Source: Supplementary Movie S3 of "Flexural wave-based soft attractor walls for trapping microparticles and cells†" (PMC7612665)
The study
The authors bond a soft PDMS microchannel and a piezoelectric transducer to a standard 1 mm thick glass microscope slide, drive the slide at its resonance frequencies (below 200 kHz), and test how the resulting acoustic forces act on suspended microparticles and motile cells.

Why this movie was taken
It tests the device on living swimmers, the unicellular green alga Chlamydomonas reinhardtii (wild-type strain CC-125), about 10 µm-scale cells that normally swim at 50-200 µm/s. The channel is rectangular, 200 µm wide and 100 µm high. Ultrasound is 164 kHz at 64 Vpp. No fluorescent marker is described; imaging is on an inverted microscope. After a title card there are two panels: left, natural swimming with ultrasound off; right, the ultrasound condition (black while the left panel plays in the frame seen). An on-screen label gives the ultrasound state. Playback is labelled 2x slow-down in the left-panel part; no clock is seen. Scale bar 100 µm.

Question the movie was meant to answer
How do the swimming cells move, and where in the channel are they, without and with ultrasound?

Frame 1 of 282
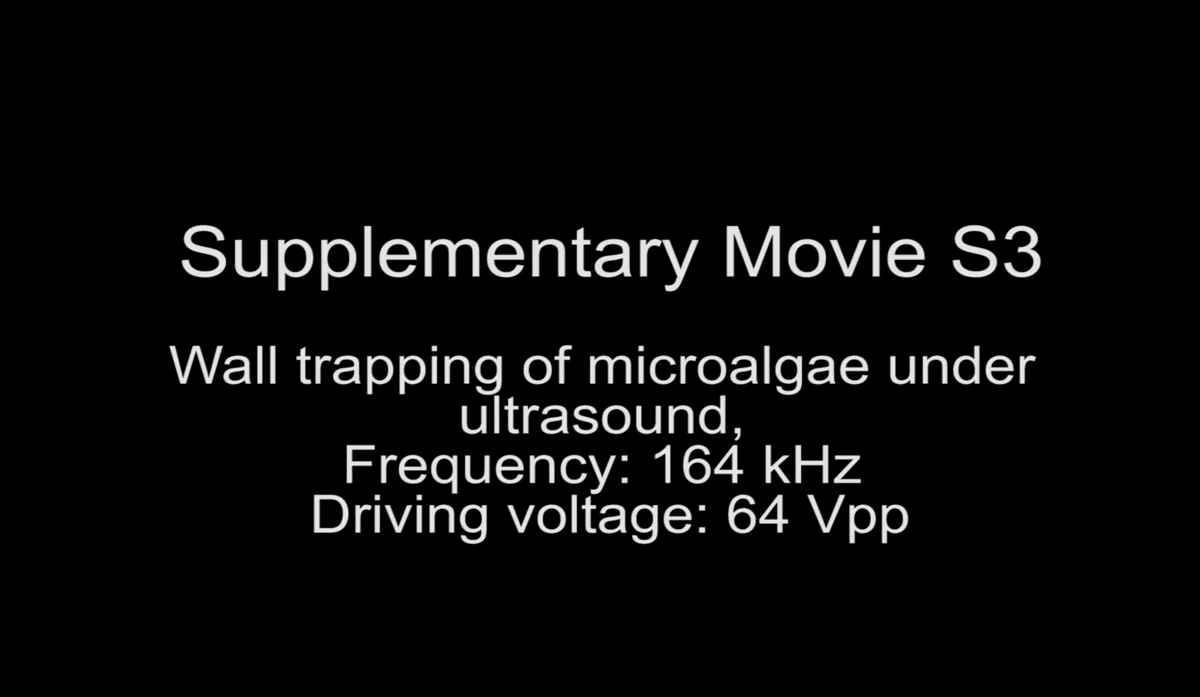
Chlamydomonas reinhardtii is a single green cell that pulls itself through water with two front flagella. Dynein motors slide the microtubules in each flagellum, and the pair beats in a breaststroke, known from other work to run at about 50-60 Hz. The cell also rolls slowly as it goes, so its path is a helix, and brief losses of synchrony between the flagella turn it. At 100 µm/s, a cell this size works against roughly 10 pN of drag, which sets the scale of force needed to overpower it. In a 200 µm wide channel a swimmer should cross from side to side within seconds, and other studies show that its flagella usually touch a wall and deflect it away.

The experiment asks whether ultrasound can override that motility. The sound wavelength in water at 164 kHz is about 9 mm, much wider than the channel, so a simple standing wave across the fluid is unlikely. Any capture would probably depend on field gradients or streaming near the vibrating boundaries.

No cells are visible yet: this is a title card giving 164 kHz and 64 Vpp. Its phrase "wall trapping" is the authors' claim, still to be tested against the ultrasound-off swimmers.

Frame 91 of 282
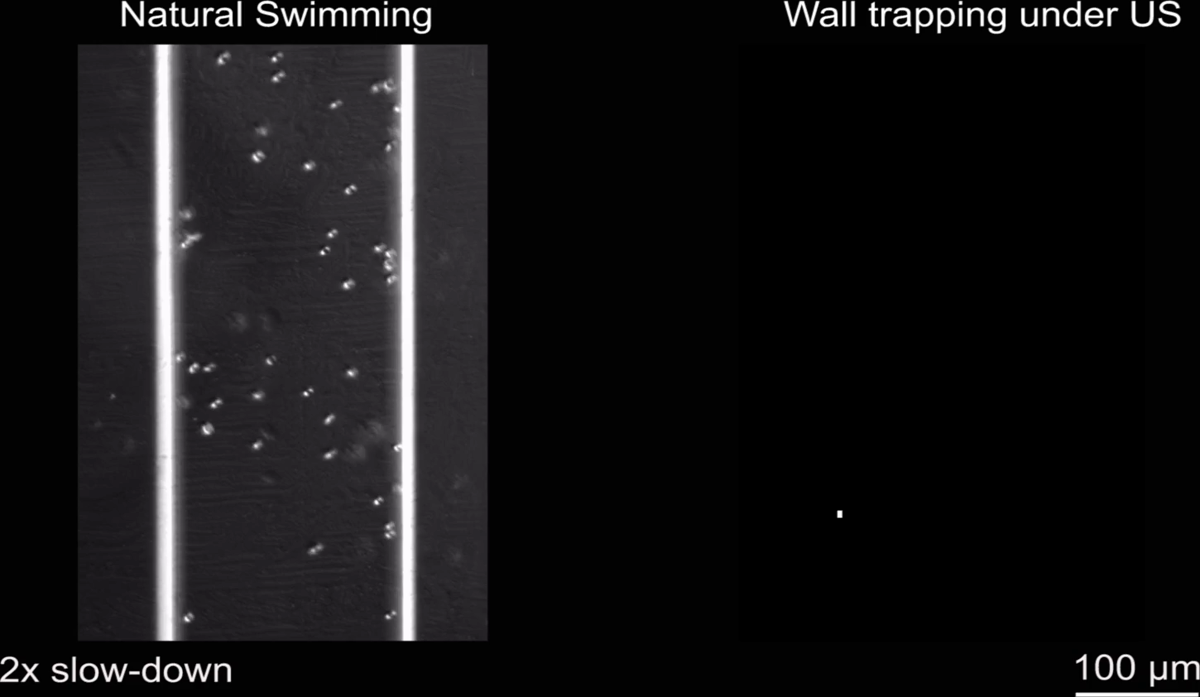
With ultrasound off, the Chlamydomonas cells occupy the whole channel, which fits a population exploring it under its own flagellar power. Roughly 40 cell bodies are visible, many of them singly in mid-channel. Some are sharp and others blurred, so the cells also sit at different depths in the 100 µm high space.

The spread is not even, however. Something like 40% of the cells lie within about 20 µm of a side wall, several in small groups, whereas a uniform population would place about 20% there. Walls therefore seem to hold cells without any sound. In other studies, flagellar contact turns Chlamydomonas away at a shallow angle, so it probably lingers near the wall before leaving; a few may simply be stuck.

One frame of cells cannot show speed or residence time, and flagella are not resolved. Being near a wall is thus weak evidence for trapping; failure to leave it under ultrasound would be stronger.

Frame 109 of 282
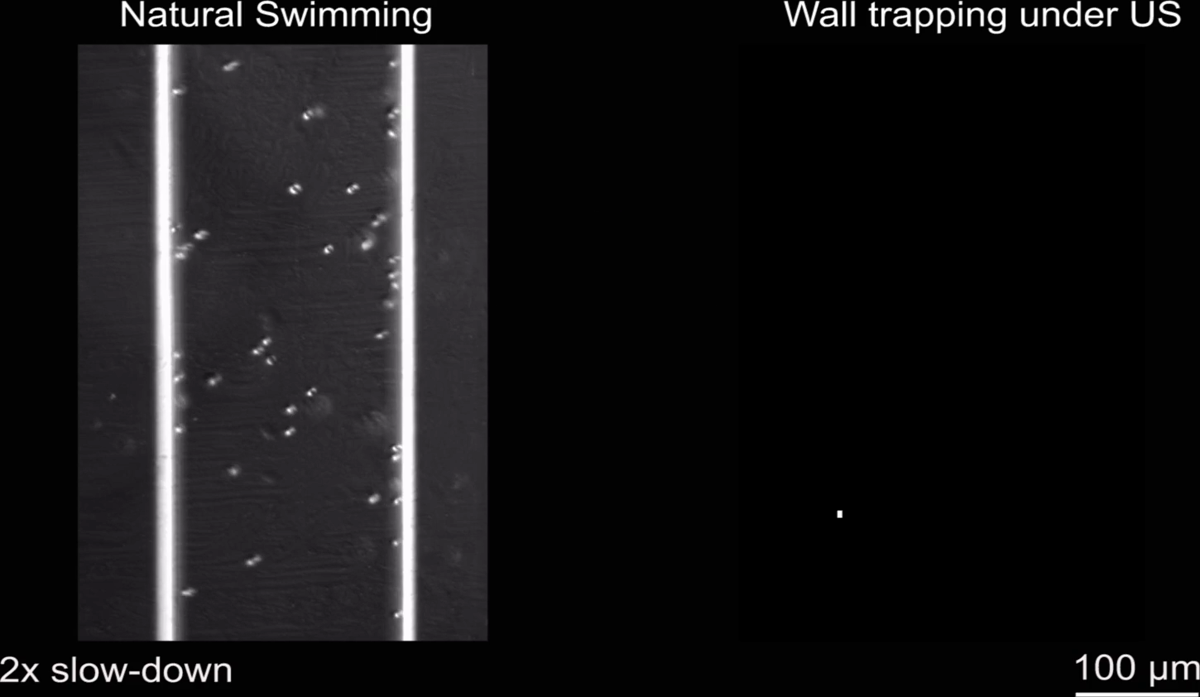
The Chlamydomonas cells drive themselves independently for most of this interval, then those near both walls are thrown outward together, which suggests that the sound has already begun to act. Free swimmers advance about 4 µm per new image with no shared heading: one crosses about 40 µm toward a wall, its neighbour goes as far along the channel, and another heads for the opposite wall. Cells near the walls move outward and inward about equally, and the share within 20 µm of a wall stays close to 45%.

In the last step the balance breaks. Of two dozen cells that were 8-45 µm from a wall, 17 shift outward and only one inward, several by 10-20 µm, when no swimmer near a wall had covered more than about 7 µm in a step. Wall occupancy rises to 50-60%. The walls and fixed marks do not shift, and lost time alone would not send swimmers outward on both sides, so an outside force or flow probably pushed them. The panel is still labelled natural swimming, so the timing is inferred.

At least four mid-channel cells barely move throughout. They may adhere to the floor or ceiling by their flagella, which hold with 1-4 nN in other work (PMC7759384), far above swimming thrust.

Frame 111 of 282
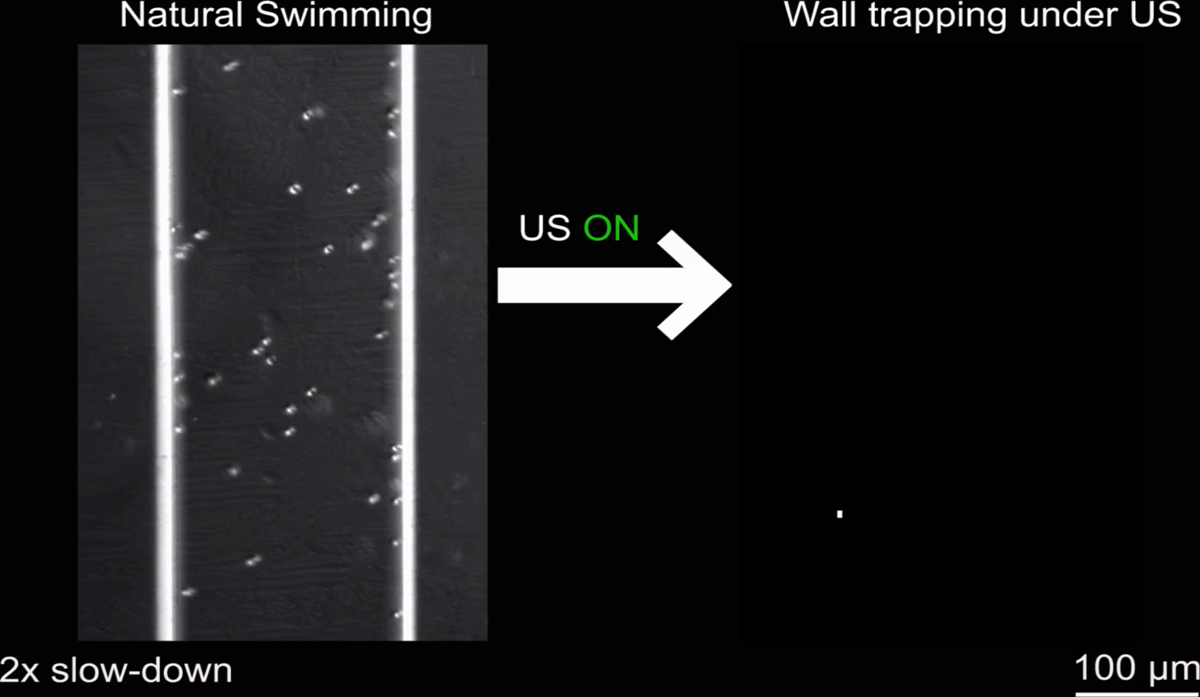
The Chlamydomonas cells show nothing new, because the recording is paused: every swimmer holds exactly the same place, including those that were crossing the channel, so this stillness is not capture. The "US ON" label appears here and points to the second panel, still empty. The held image is probably not a clean view of unsonicated cells, since those beside both walls had just moved outward together in the last live step.

What comes next can separate several causes. A sound field acting on the cell body would probably keep drawing cells to particular sites while their flagella beat, so captured cells should jitter or turn in place. Cells stuck by their flagella would not need to migrate first. Vibration might also act on the cell itself: in other work, mechanical stimulation of Chlamydomonas triggers calcium-dependent changes in flagellar beating. That would alter swimming, but it would not readily explain cells on opposite sides jumping toward their nearest wall at once.

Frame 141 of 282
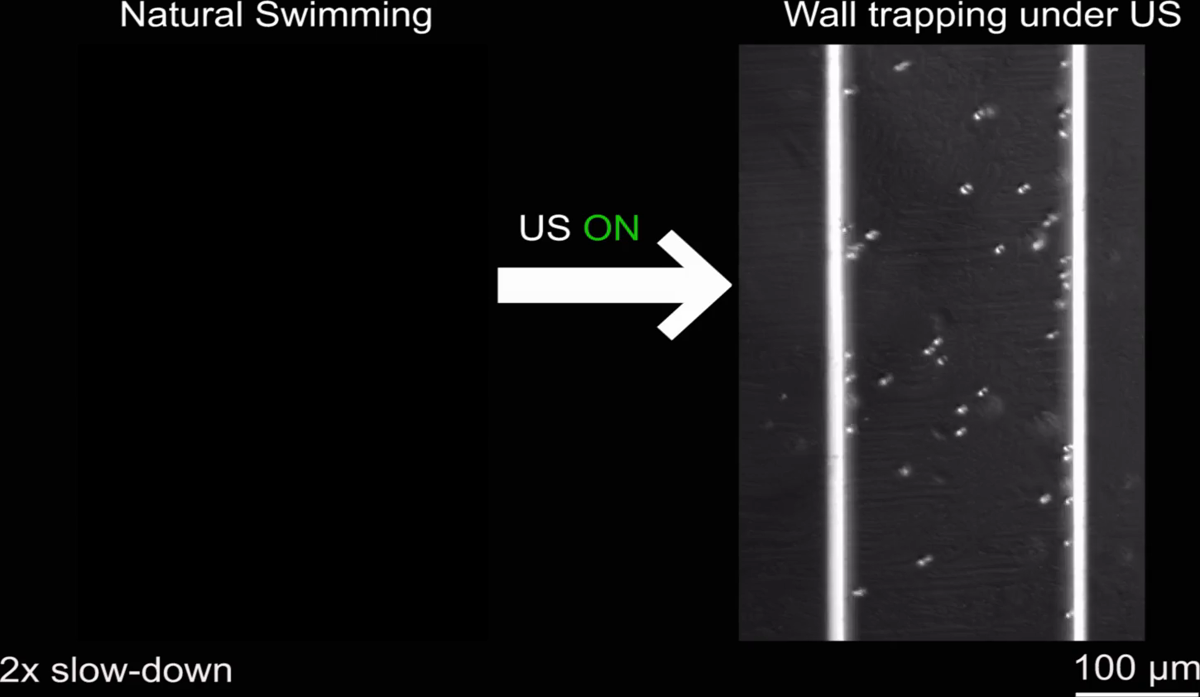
The Chlamydomonas cells have not moved since the pause: each sits exactly where it was, relative to the walls and its neighbours, when the first sequence ended. The second panel therefore continues with the same population, so every cell can serve as its own control, a stronger test than comparing two separate samples.

This starting state is already biased toward the walls. At least half of the cells lie beside one, more of them along one wall than the other, and part of that bias comes from the shared outward step just before the pause. Near-wall cells are therefore probably in the first moment of capture, and the informative cells are the mid-channel ones. A free swimmer there could reach a wall in about 0.5-2 s by its own flagella, so one arrival proves little, whereas many cells converging and staying would not fit independent swimming.

The stationary mid-channel cells should probably resist if they are anchored: in other work, flagellar adhesion to glass holds with 1-4 nN (PMC7759384), far above swimming thrust.

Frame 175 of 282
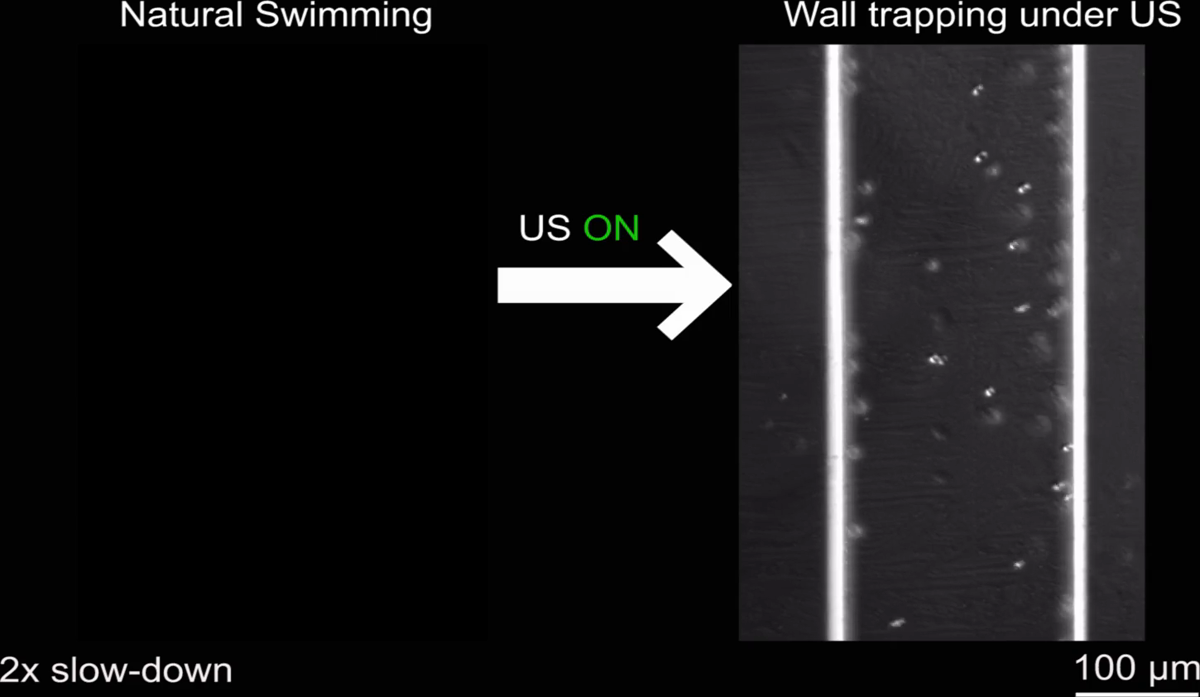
With ultrasound on, Chlamydomonas cells near the walls are caught within the first few images. In the first new image most remaining near-wall cells again step outward and press into a row along each wall. Over about five more images both rows blur, while several mid-channel cells stay crisp, so the captured cells have changed height rather than the focus slipping. About two thirds of the cells then lie within 20 µm of a wall. Free swimmers had turned and left the walls individually, so a force or flow on the cell bodies probably overrides flagellar thrust there.

Mid-channel cells still reach the walls singly. One swims straight to a wall, stops there and blurs within a few images; another leaves a trio for the same wall; and two head about 50 µm toward the opposite one. Capture is incomplete, because blurred cells also appear farther in from the walls and wall occupancy eases to about 55% by the end, though blurred cells are hard to count. Return inward at another height could be streaming rolls or cells swimming free.

At least three mid-channel cells hold nearly still, as expected if they are anchored by their flagella, so the vibration does not dislodge every cell.

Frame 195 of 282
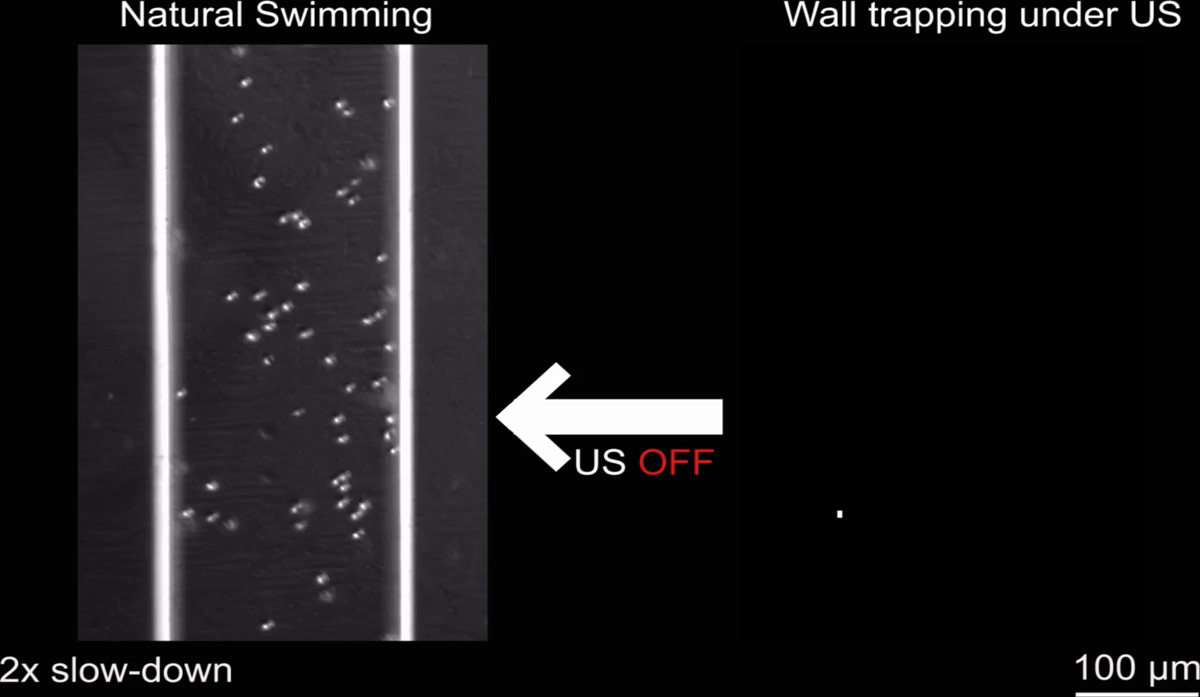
With ultrasound off, the Chlamydomonas population has spread back into the channel, which suggests that the hold at the walls is reversible and does not disable the flagella. Late in the ultrasound sequence the film skips ahead and then holds one still image: both walls are lined with out-of-focus cells and only a handful of sharp ones remain in the interior. Now roughly 50 cells are visible, most of them sharp, and only about a quarter to 30% lie within 20 µm of a wall. The blurred wall rows were therefore probably captured cells held at another height.

The arrow leads back from the ultrasound panel, and fixed marks and one immobile mid-channel cell occupy matching places, so this is the same field. Two other cells that had held still through the sonication are gone from their sites, so they were not permanently anchored.

The cells have probably reached the middle and the focal depth under their own thrust once the force vanished. They remain sparser on one side, so mixing looks incomplete. Release cannot separate radiation force from streaming, since both stop with the drive. The cut also hides the delay, and a single view cannot show renewed swimming.

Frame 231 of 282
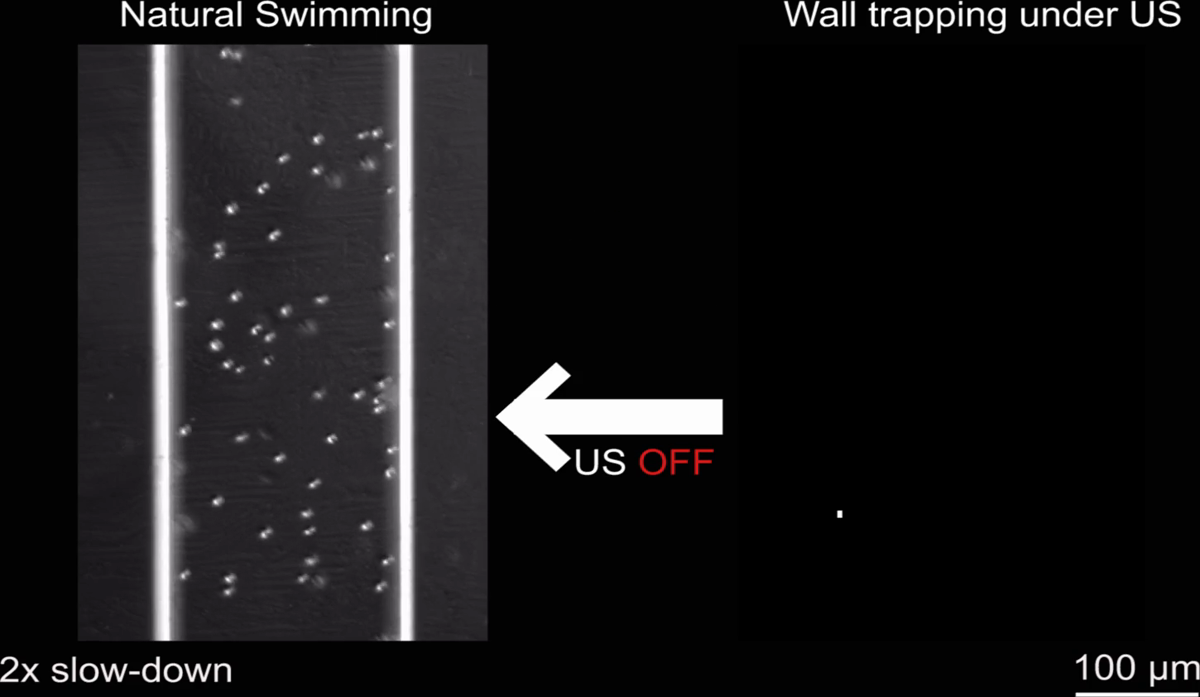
After the ultrasound, the Chlamydomonas population keeps remixing under its own flagellar power. Swimmers again advance about 4 µm per new image, the same pace as before sonication, so capture has left no obvious loss of motility. Wall occupancy barely changes, at roughly a quarter to a third of some 55 cells within 20 µm of a wall, because cells both arrive and leave. One swims about 25-30 µm to the sparser wall and then lingers beside it, while another leaves that wall for the interior. That third of the channel gains cells, and the cluster nearer the opposite wall loosens, as expected from swimmers with independent headings. The mean displacement of moving cells is close to zero along the channel, so no flow carries them.

Wall contact can still last: a small group remains beside the fuller wall, through flagellar contact, adhesion or repeated encounters that these views cannot separate. One mid-channel cell never moves, so it is probably anchored to the floor or ceiling, or dead.

The cells that were held at another height now stay mostly in focus and spread out, as expected if nothing but their own swimming positions them.

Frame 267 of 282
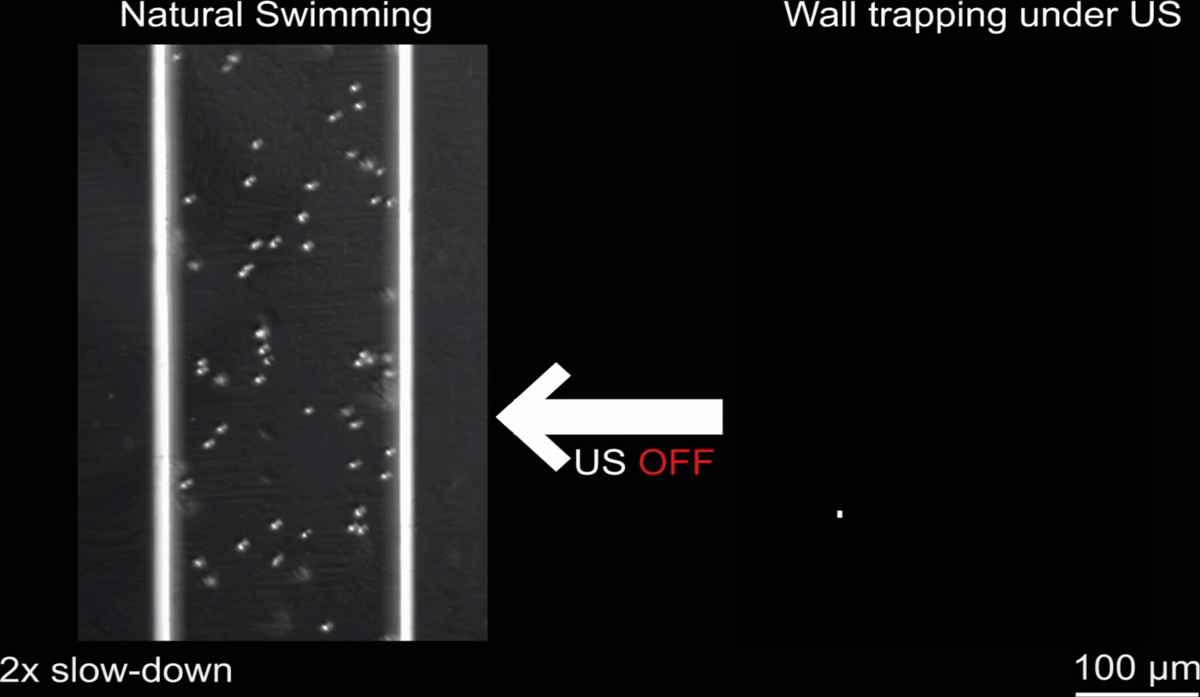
Chlamydomonas cells use the side walls as temporary guides, which suggests that flagellar contact redirects them without holding them; in other work confined cells of this species also travel along boundaries (PMC9683786). On the fuller wall, two cells travel along the surface in opposite directions, roughly 30-40 µm each, one joining the persistent group. A shared flow along that wall would not produce this, so the cells are probably driving themselves. On the sparser wall, one cell slides about 30 µm, then turns inward and leaves the focal depth, as another swims in and lingers.

Arrivals and departures leave about 30% of some 50 cells within 20 µm of a wall, somewhat above an even spread and below the roughly 45% seen before the ultrasound. The higher earlier share was therefore probably not a fixed property of the walls.

Swimmers also bunch briefly in mid-channel near a stationary cell; crossing paths could explain this without attraction. A second, out-of-focus cell nearer the fuller wall barely moves, so more than one cell may be anchored, probably at different heights.

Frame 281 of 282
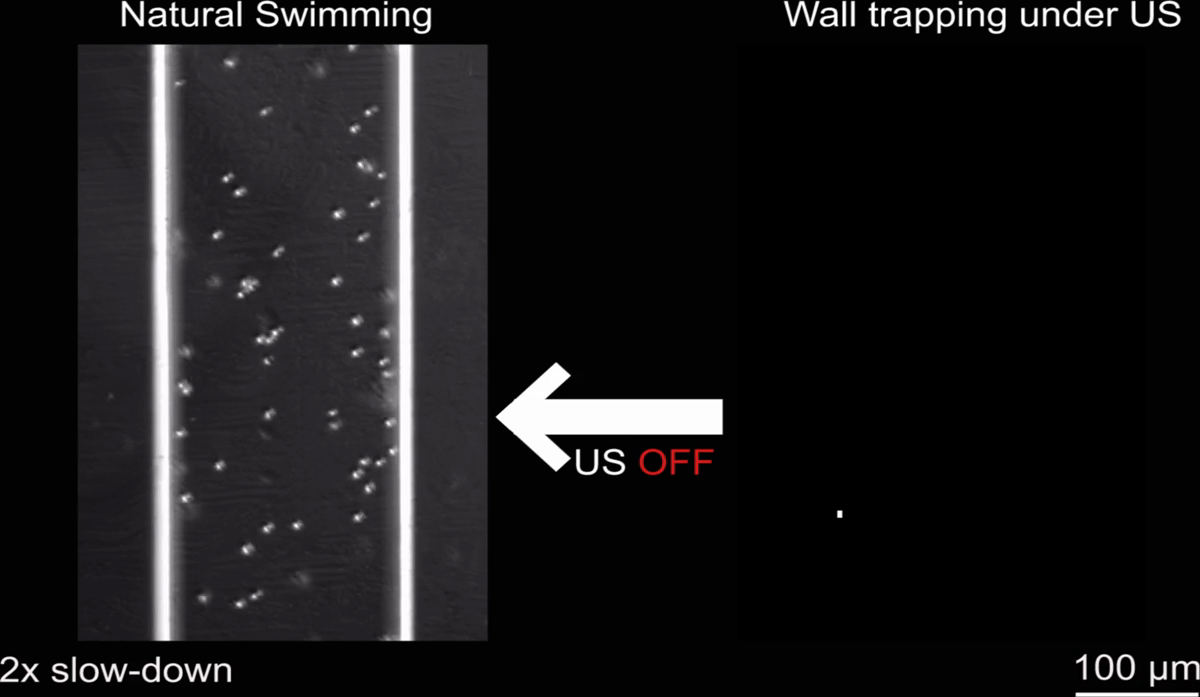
Released Chlamydomonas cells choose their paths individually, even beside the same wall, which suggests that flagellar steering and wall contact set where they go. Three neighbours swim up to the sparser wall; there, two turn one way along it and the third turns the other. Of another pair nearby, one continues to the wall while its partner turns back into the channel. A shared flow or wall attraction would not split neighbours like this, and it is the opposite of the outward step that cells on both sides took together when the ultrasound began.

The persistent group on the fuller wall loosens while another gathers farther along it, and a second knot forms in mid-channel where several paths converge. One mid-channel cell, probably anchored, stays put throughout.

Roughly 30% of some 50 cells now lie within 20 µm of a wall, up slightly, so wall occupancy fluctuates without sound. The recovery therefore ends with continual exchange. Against it, the rows of blurred cells along both walls under ultrasound point to capture but do not distinguish radiation force from streaming.

